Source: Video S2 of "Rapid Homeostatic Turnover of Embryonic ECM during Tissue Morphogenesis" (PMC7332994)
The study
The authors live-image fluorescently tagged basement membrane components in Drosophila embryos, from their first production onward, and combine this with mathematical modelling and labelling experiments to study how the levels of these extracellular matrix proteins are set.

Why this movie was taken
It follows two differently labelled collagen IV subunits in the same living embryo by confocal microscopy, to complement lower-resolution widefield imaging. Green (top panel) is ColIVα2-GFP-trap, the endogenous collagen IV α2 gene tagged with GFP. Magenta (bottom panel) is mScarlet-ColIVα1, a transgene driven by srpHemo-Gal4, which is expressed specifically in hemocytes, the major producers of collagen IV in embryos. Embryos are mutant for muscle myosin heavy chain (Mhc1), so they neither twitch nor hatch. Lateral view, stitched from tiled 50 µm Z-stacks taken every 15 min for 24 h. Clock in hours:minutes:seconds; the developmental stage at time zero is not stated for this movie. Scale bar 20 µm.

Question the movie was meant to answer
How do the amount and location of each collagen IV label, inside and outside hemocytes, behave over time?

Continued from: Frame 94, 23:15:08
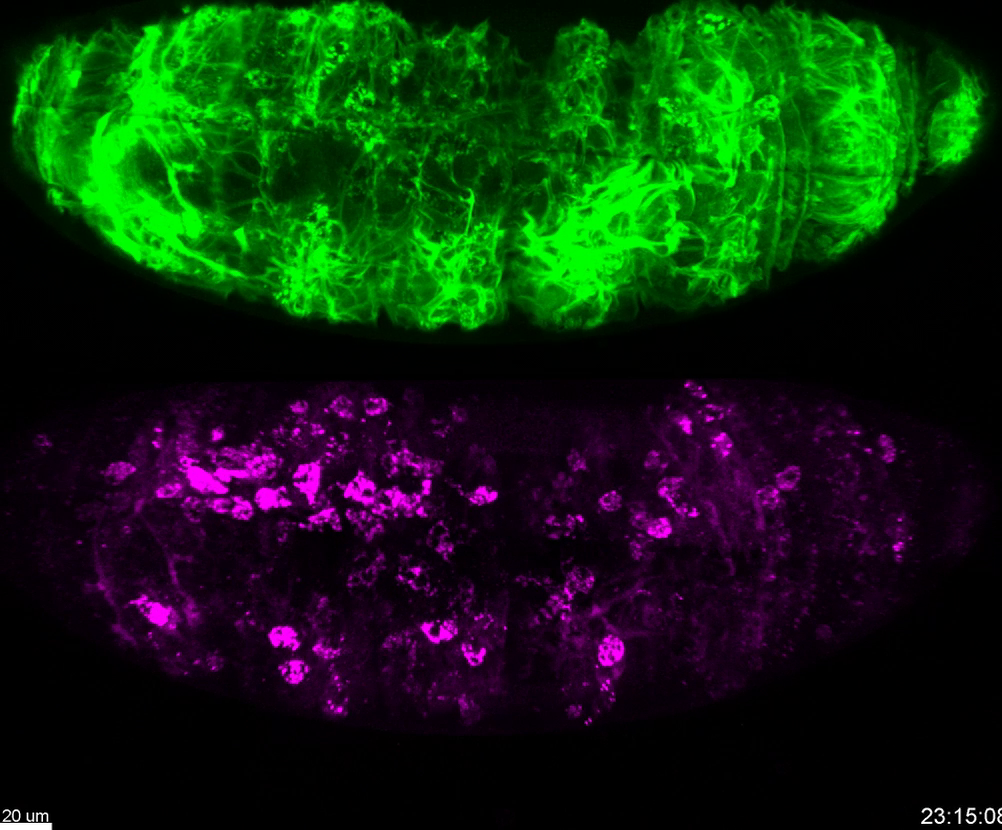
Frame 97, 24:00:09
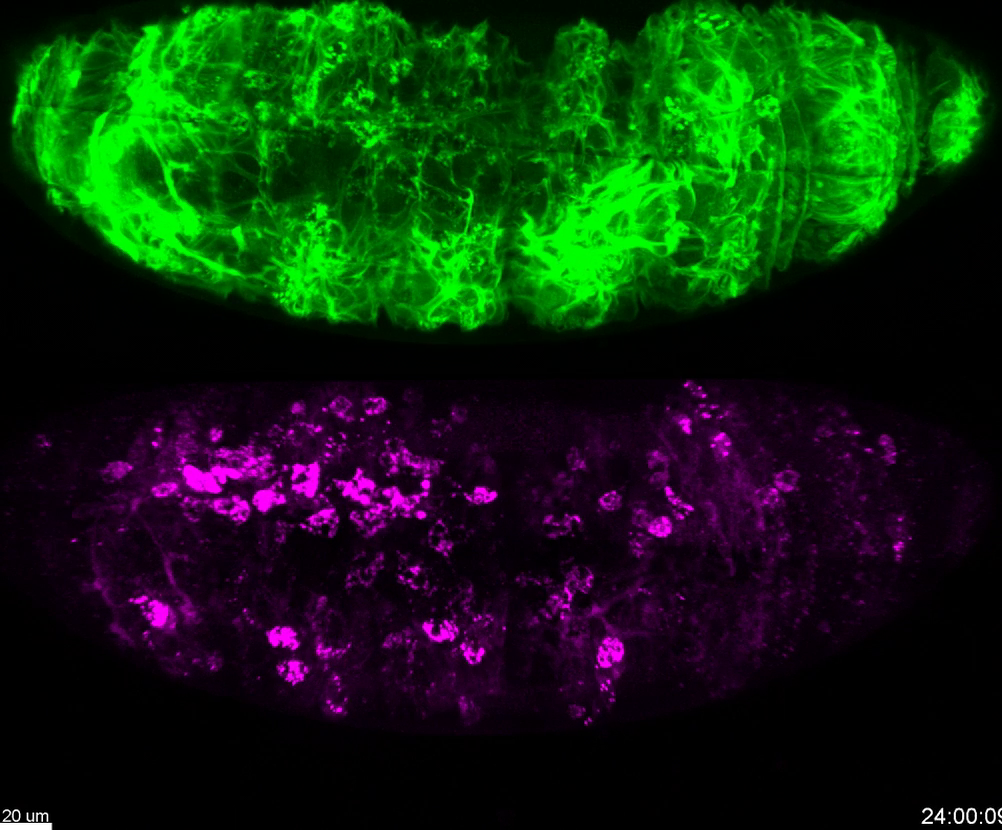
Basement membranes gain only a little more α2-GFP in these 45 minutes: the flank meshes, anteroventral bands and posterior fan keep their layout and brighten by about 1–4%. In the mid-body meshes this is close to the slow pace just before, while posterior regions gain more slowly than before. Deposition therefore still slightly exceeds detectable loss, although individual trimers could be exchanging. The interval is too short to establish a plateau, and saturation hides any gain in the brightest bands.

Hemocytes mostly stay in place but remain active. A cell dorsal to the posterior fan draws into a narrow, elongated form, and the bright ventral pair changes shape slightly. The anterodorsal group keeps its mScarlet-α1, while the anterior arcs and fan retain only faint traces.

The two pools therefore end in different places: α2-GFP mainly in matrix, though still present in many of the remaining bright hemocytes, and visible mScarlet-α1 mainly in those hemocytes. Driver-made α1 did reach the matrix earlier, so the later difference probably reflects matrix turnover and replacement by trimers with unlabelled α1, as the driver's output wanes in many cells. Continued production or retention would keep the bright hemocytes labelled, and bleaching could also contribute.

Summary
Hemocytes make collagen IV chains, which assemble into trimers in the ER, are secreted, and bind laminin-rich surfaces, according to other work. At 0 h they already contained mScarlet-α1, while α2-GFP was barely detectable. Endogenous α2 became visible in some of the same cells by 1–1.5 h, in about a third by 3 h and in over four-fifths by 6 h. Fine strands carrying both labels appeared from about 4.5–5 h, although some early lines may have been cell processes. Matrix mScarlet-α1 levelled off from about 7 h while α2-GFP kept rising in strands, arcs and organ-associated meshes, which outshone the hemocytes from about 9–11 h. From about 13–14 h matrix mScarlet-α1 declined, and the area of bright mScarlet-α1 hemocytes shrank to about a quarter of its 6–9 h size by the end. Most of the remaining bright cells still held α2-GFP. Hemocytes became more settled, though some still changed shape or wandered. α2-GFP was still rising by 1–4% in the last 45 minutes, so a plateau is not shown.

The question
The movie answers this clearly for location and partly for amount. α2-GFP appears in hemocytes, then accumulates outside them and stays there, while many hemocytes keep some (3:00, 6:00, 11:15, 14:15 and 24:00). mScarlet-α1 starts high in hemocytes, reaches shared strands, levels off, then fades from matrix while persisting in fewer, but still bright, hemocytes (6:00, 8:45, 14:15, 17:15, 24:00). Thus the two labels share structures but not time courses. The companion widefield movie agrees: whole-embryo mScarlet-α1 peaks and falls while α2-GFP continues to rise. Absolute amounts cannot be compared between fluorophores, bright regions saturate, and rolling and a tissue shift near 11:15–11:30 change what is in view. The movie cannot separate synthesis, secretion and turnover, and bleaching could contribute to the mScarlet loss.

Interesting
1. Matrix loses mScarlet-α1 while α2-GFP persists or rises, even in the same anterior arcs. The most anterior arc loses about half its mScarlet-α1 above local background between 13:15 and 17:15, comparable to the roughly 4 h half-life from companion photoconversion. Trimers may be turning over and being replaced by ones with unlabelled α1 as the driver wanes. I am confident of the divergence, moderately of turnover. Photoconvertible endogenous α1 and α2, with bleaching controls, would test it.

2. Hemocytes lose mScarlet-α1 unevenly: the anterodorsal group stays bright while several flank cells dim and become speckled. They may differ in driver activity, export or degradation. I am confident of the difference, unsure of the cause. Single-cell driver reporters, ER and lysosome markers, and a timed driver shut-off would help.

3. Dense α2-GFP bundles form locally, including the posterior fan, far brighter than nearby meshes. Hemocytes that still hold α2-GFP could supply them, and fat body, a known late source (PMC5714436), could add to this; abnormal muscle could shape them. I am unsure of both. Tissue-specific α2 knockdown would test source; muscle and laminin markers in embryos with and without muscle myosin would test the bundles.

